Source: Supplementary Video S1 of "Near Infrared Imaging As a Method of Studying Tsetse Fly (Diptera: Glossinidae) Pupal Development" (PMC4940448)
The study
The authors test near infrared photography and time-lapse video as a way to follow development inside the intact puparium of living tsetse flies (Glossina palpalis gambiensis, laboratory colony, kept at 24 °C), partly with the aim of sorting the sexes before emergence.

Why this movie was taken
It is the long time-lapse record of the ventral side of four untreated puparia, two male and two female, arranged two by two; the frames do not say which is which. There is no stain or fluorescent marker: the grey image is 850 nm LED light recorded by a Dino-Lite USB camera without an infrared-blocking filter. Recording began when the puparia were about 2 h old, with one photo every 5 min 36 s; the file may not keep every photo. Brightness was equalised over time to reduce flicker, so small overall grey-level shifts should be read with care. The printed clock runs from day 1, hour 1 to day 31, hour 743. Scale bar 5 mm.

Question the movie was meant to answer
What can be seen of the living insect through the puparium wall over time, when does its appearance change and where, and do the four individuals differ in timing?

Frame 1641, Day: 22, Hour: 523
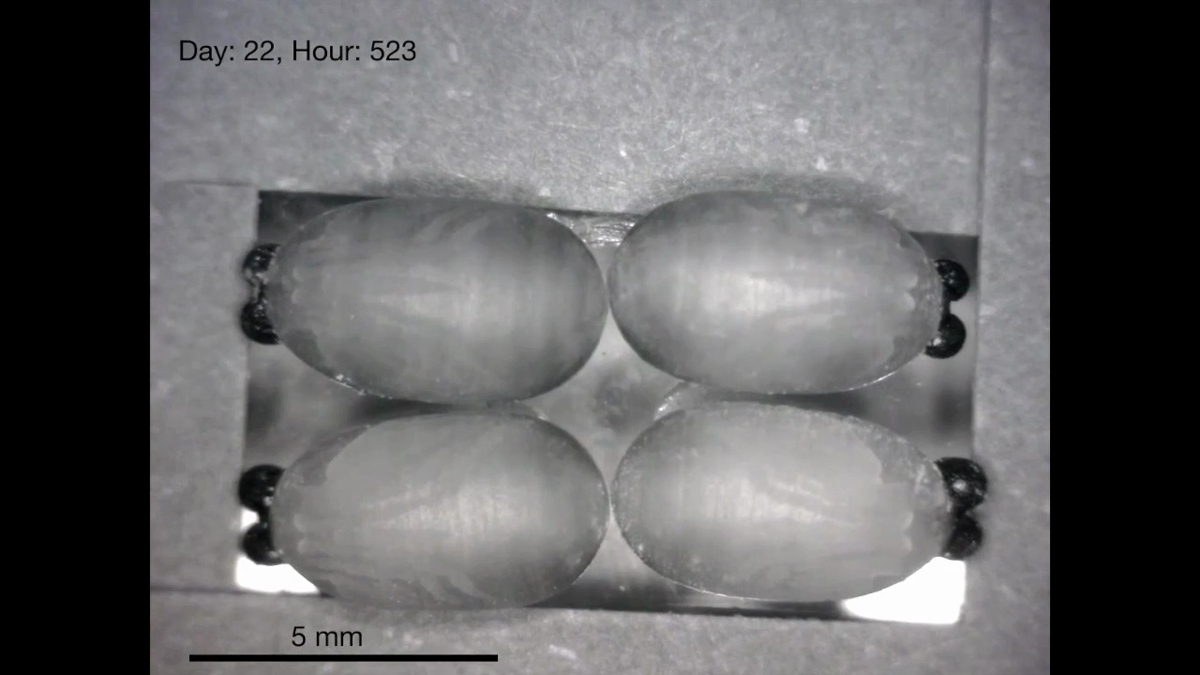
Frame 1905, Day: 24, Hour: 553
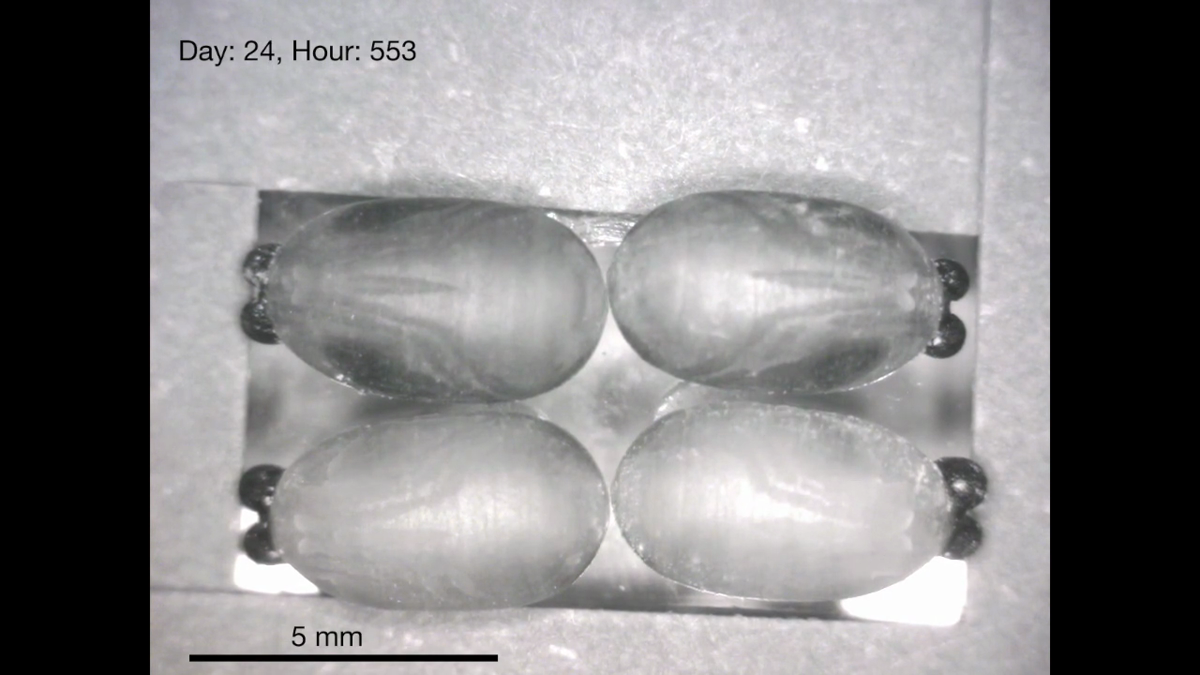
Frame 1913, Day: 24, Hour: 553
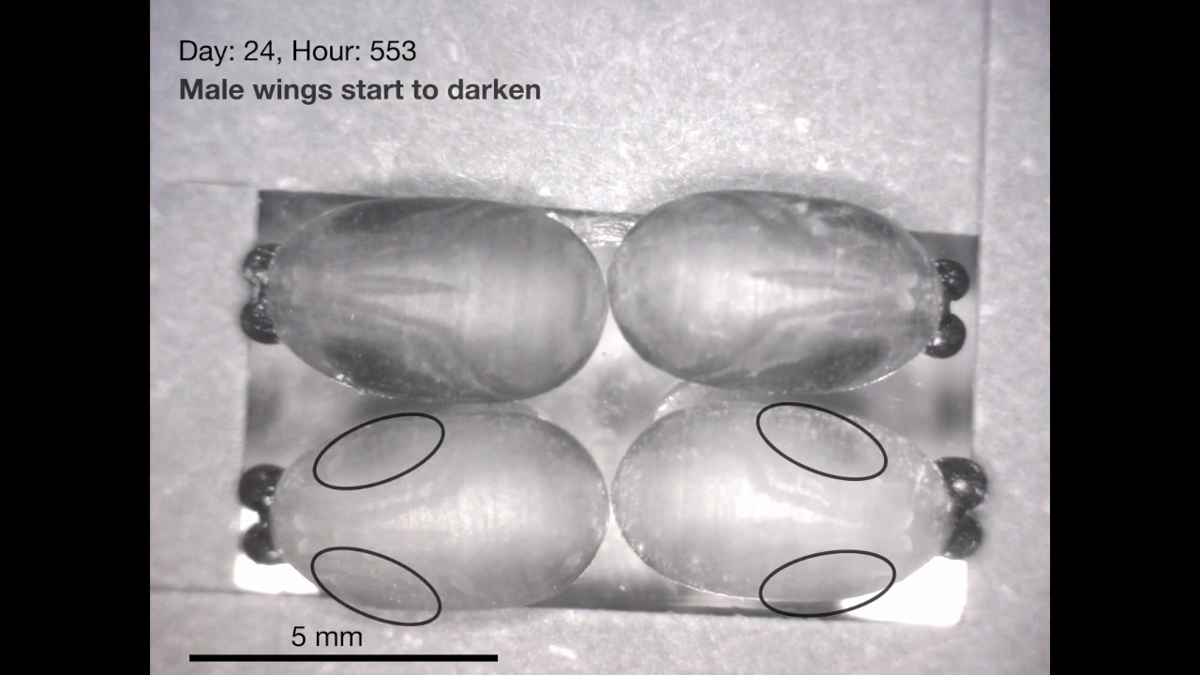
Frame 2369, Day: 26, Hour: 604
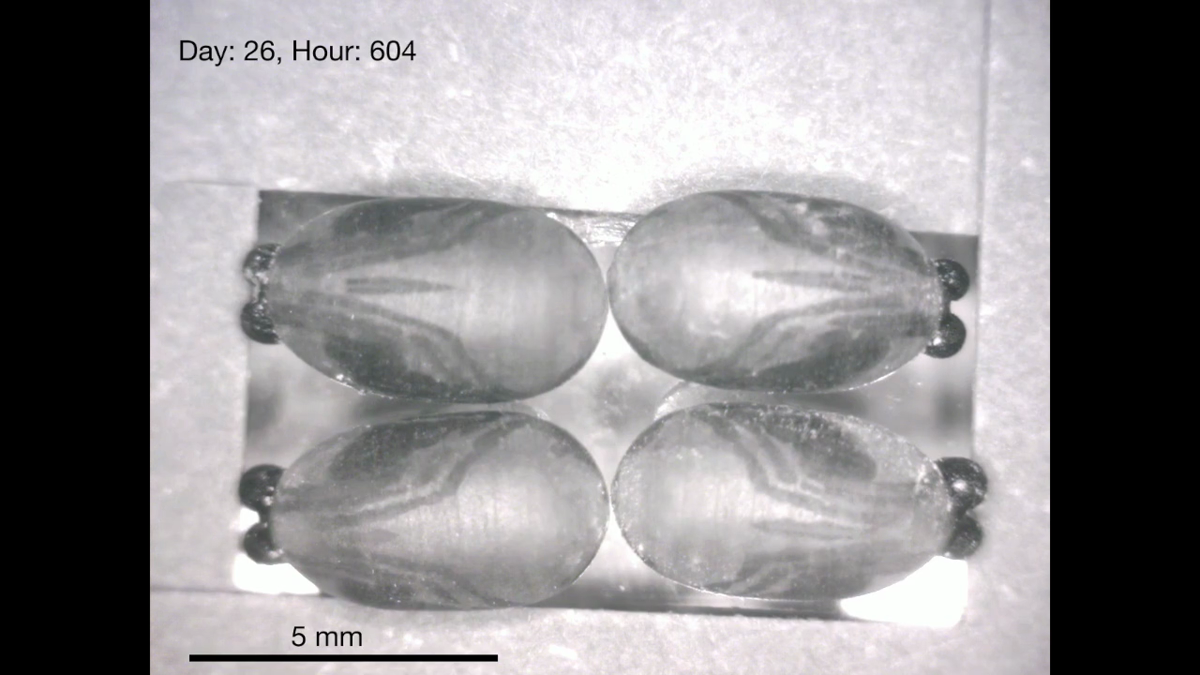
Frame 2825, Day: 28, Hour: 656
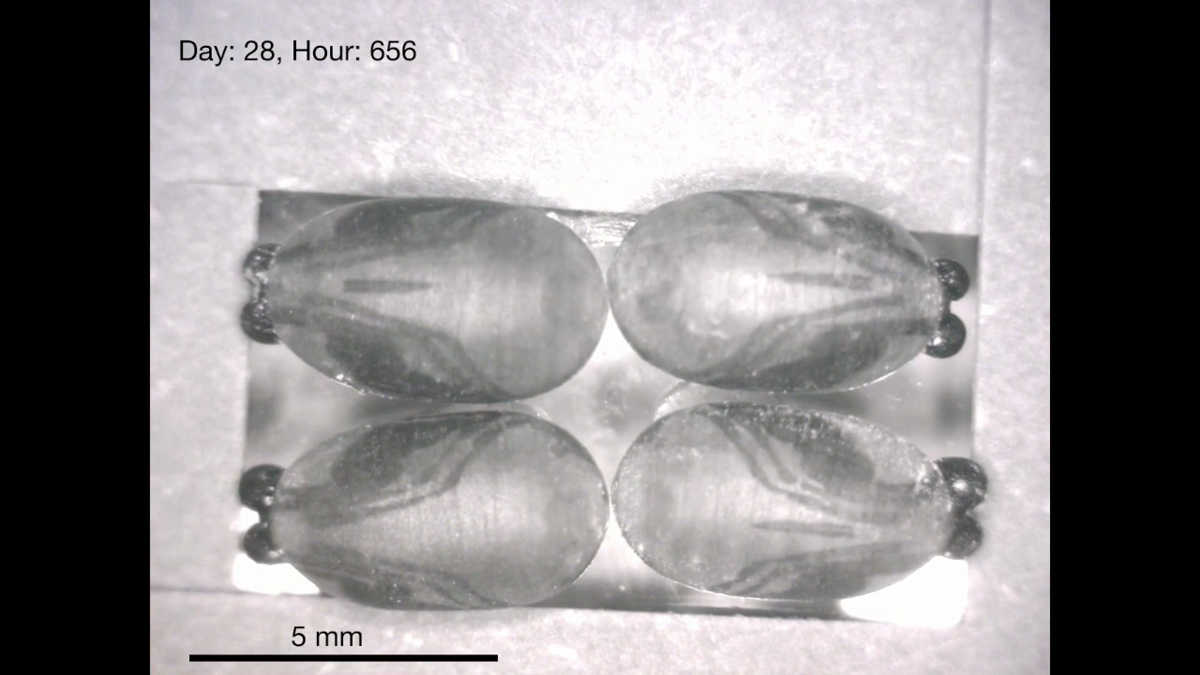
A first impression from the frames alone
Males seem to run the late programme more slowly as well as start it later. Seen in the frames: wing patches are about half developed at hours 526-530 in females and 554-556 in males, a gap of about 25-30 h. Loosening starts near hours 659 and 667 in females and 702 and 704 in males, a gap of about 40 h. Breakout is at about 680 and 693 in females and 727 and 738 in males, a gap of about 46 h. The interval from half-dark wings to loosening is therefore about 130-140 h in females and nearly 150 h in males. Established: pharate female tsetse melanise earlier than males. Inference: a fixed offset followed by equal rates would keep the lag constant, so its growth suggests a rate difference or a further male-specific wait. With two animals per sex this is only a lead.

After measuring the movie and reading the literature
Male tsetse pupae seem to fall further behind
In one film of four tsetse pupae, the two males showed no delay on day 5 but trailed the two females by roughly 30 hours at wing darkening, 38 at loosening from the shell and 46 at breakout, which hints at slower male development, although the wing figure is partly reconstructed and four animals cannot prove a sex difference.

Three tests this claim needs cannot be run on the available films: more sexed animals, randomised positions, and an uncut record of female wing darkening. What follows describes two females and two males.

Female tsetse emerge before males. The first reader noticed that the female lead seems to widen late in pupal life and proposed a slower male programme.

The last two milestones are firm. The fly loosens from the wall at 662 and 668.5 h in females and near 703 h in both males. Breakout comes at 680 and 693.5 h against 727 and 739 h. The lag is 38 h, then 46 h. Wings are less firm. Male wings are half dark at 554-555 h, but female wings are already darkening when the film resumes after a two-week cut. My first estimate, 28.75 h, was falsely precise: a smooth template gives only a lower limit of about 25 h. Anchoring on the day-8 grey level and allowing for the brightening seen in males gives 25-32.5 h. The reader's 25-30 h is therefore reasonable.

On day 5, when the pupa first shows, neither male is later than both females, and one is the earliest of four. The delay must build up afterwards. Males take about 8% longer to reach half-dark wings and about 5-6% longer from wings to loosening. A generally slower male tempo would explain this without a separate late start. That cause is inferred.

Several results go against it. The final interval is 40% longer in males, so one ratio does not fit throughout, and there 1 of 4 male-female pairs is reversed. Male wing-to-loosening times are longer in 4 of 4 pairs, but by only an hour or two for the slower female at the upper wing estimate. The two females differ by 6.5 h. Leg contrast shows no clear widening. Alignment failed on the males' lower wings in a control. Both females lie in the top row and both males below. Two of four flies never finished emerging, and one was stood on by an emerged fly.

The source paper gives earlier female wings and emergence, but no intervals by sex; Figs 5-9 add none. The nearest paper opened says females 'develop faster' and melanise 1-2 days before males. What remains new is the interval pattern in four animals: a lead to test on sexed pupae in randomised positions.

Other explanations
1. Constant male offset plus individual variation (about 0.3). For: n=2 per sex; even complete separation gives two-sided p=1/3; within-sex spreads 6.5-13 h; 1 of 4 pairs is reversed from loosening to breakout. Against: lag at loosening and breakout exceeds the largest anchored wing lag.

2. Row position (about 0.15). 2 of 2 females are in the top row and 2 of 2 males below, so a small temperature gradient would mimic the result. All four emerged on clock days 29-31, before the paper's 32-37 days; warming or a clock offset is possible (inference). Against: earlier female emergence is well established.

3. A male-specific wait just before breakout (about 0.15). For: ratio 1.40 in the last interval. Against: only BR is long (36 h); BL (24 h) is shorter than the female TL (25 h).

4. Disturbance: an emerged fly stood over TL just before TL broke out; TL and BL (2 of 4) never finished emerging, so breakout is the weakest milestone.

5. Measurement artefact. Caption ellipses disturb leg texture; wing fits are degenerate without an outside baseline; the censored-male control recovered zero shift within 0.5 h for upper wings but missed by up to 6 h for lower wings at the female-equivalent start, and by up to 13 h at a later start. Loosening and breakout steps are abrupt and not affected.

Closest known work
Nearest opened: PMC10191111 (passages). Same subspecies and laboratory, five batches of 60 pupae imaged daily on days 19-27 and sexed at emergence; females 'develop faster', melanise 1-2 days before males and emerge on average two days earlier. Its Fig. 3 plots melanisation index by age (caption only seen). In the passages read, no within-animal interval from wings to loosening or breakout.

PMC4940448 (source, opened in full): same animals, earlier wings and emergence in females.

PMC8795210 (opened): Drosophila females have a shorter pupal period by about 4 h, dependent on Sxl; timed only from pupariation to eclosion.

PMC4190579 (opened, passages): female emergence from day 32-33, remaining pupae taken as male on day 35; no internal stages.

PMC7237048 (opened, passages): pupal duration against temperature; cites Phelps & Burrows 1969 and Hargrove & Vale 2019, which I could not open and which may bear on sex-specific duration.

Left as new: only the per-animal intervals and the growing lag, in four animals.

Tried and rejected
Free logistic fits of female wings: unstable. Male-template shift of exactly 28.75 h: identical in all wings and windows, hence suspicious; it vanished with a smooth template, which gives only a lower bound, and was replaced by the baseline-anchored range. Day-8 baseline alone: male ratios rise 0.045-0.134 before darkening, so that rise was allowed for. Lower-wing templates: control failed by up to 6 h at the matched start, up to 13 h later. Proboscis: noisy, invisible in BL. Leg texture: caption ellipses masked; no clear growth. Day-5 peaks at 107.6 h in TR and 115.3 h in BR coincide with a caption line and were ignored. House fly movie: uninformative.

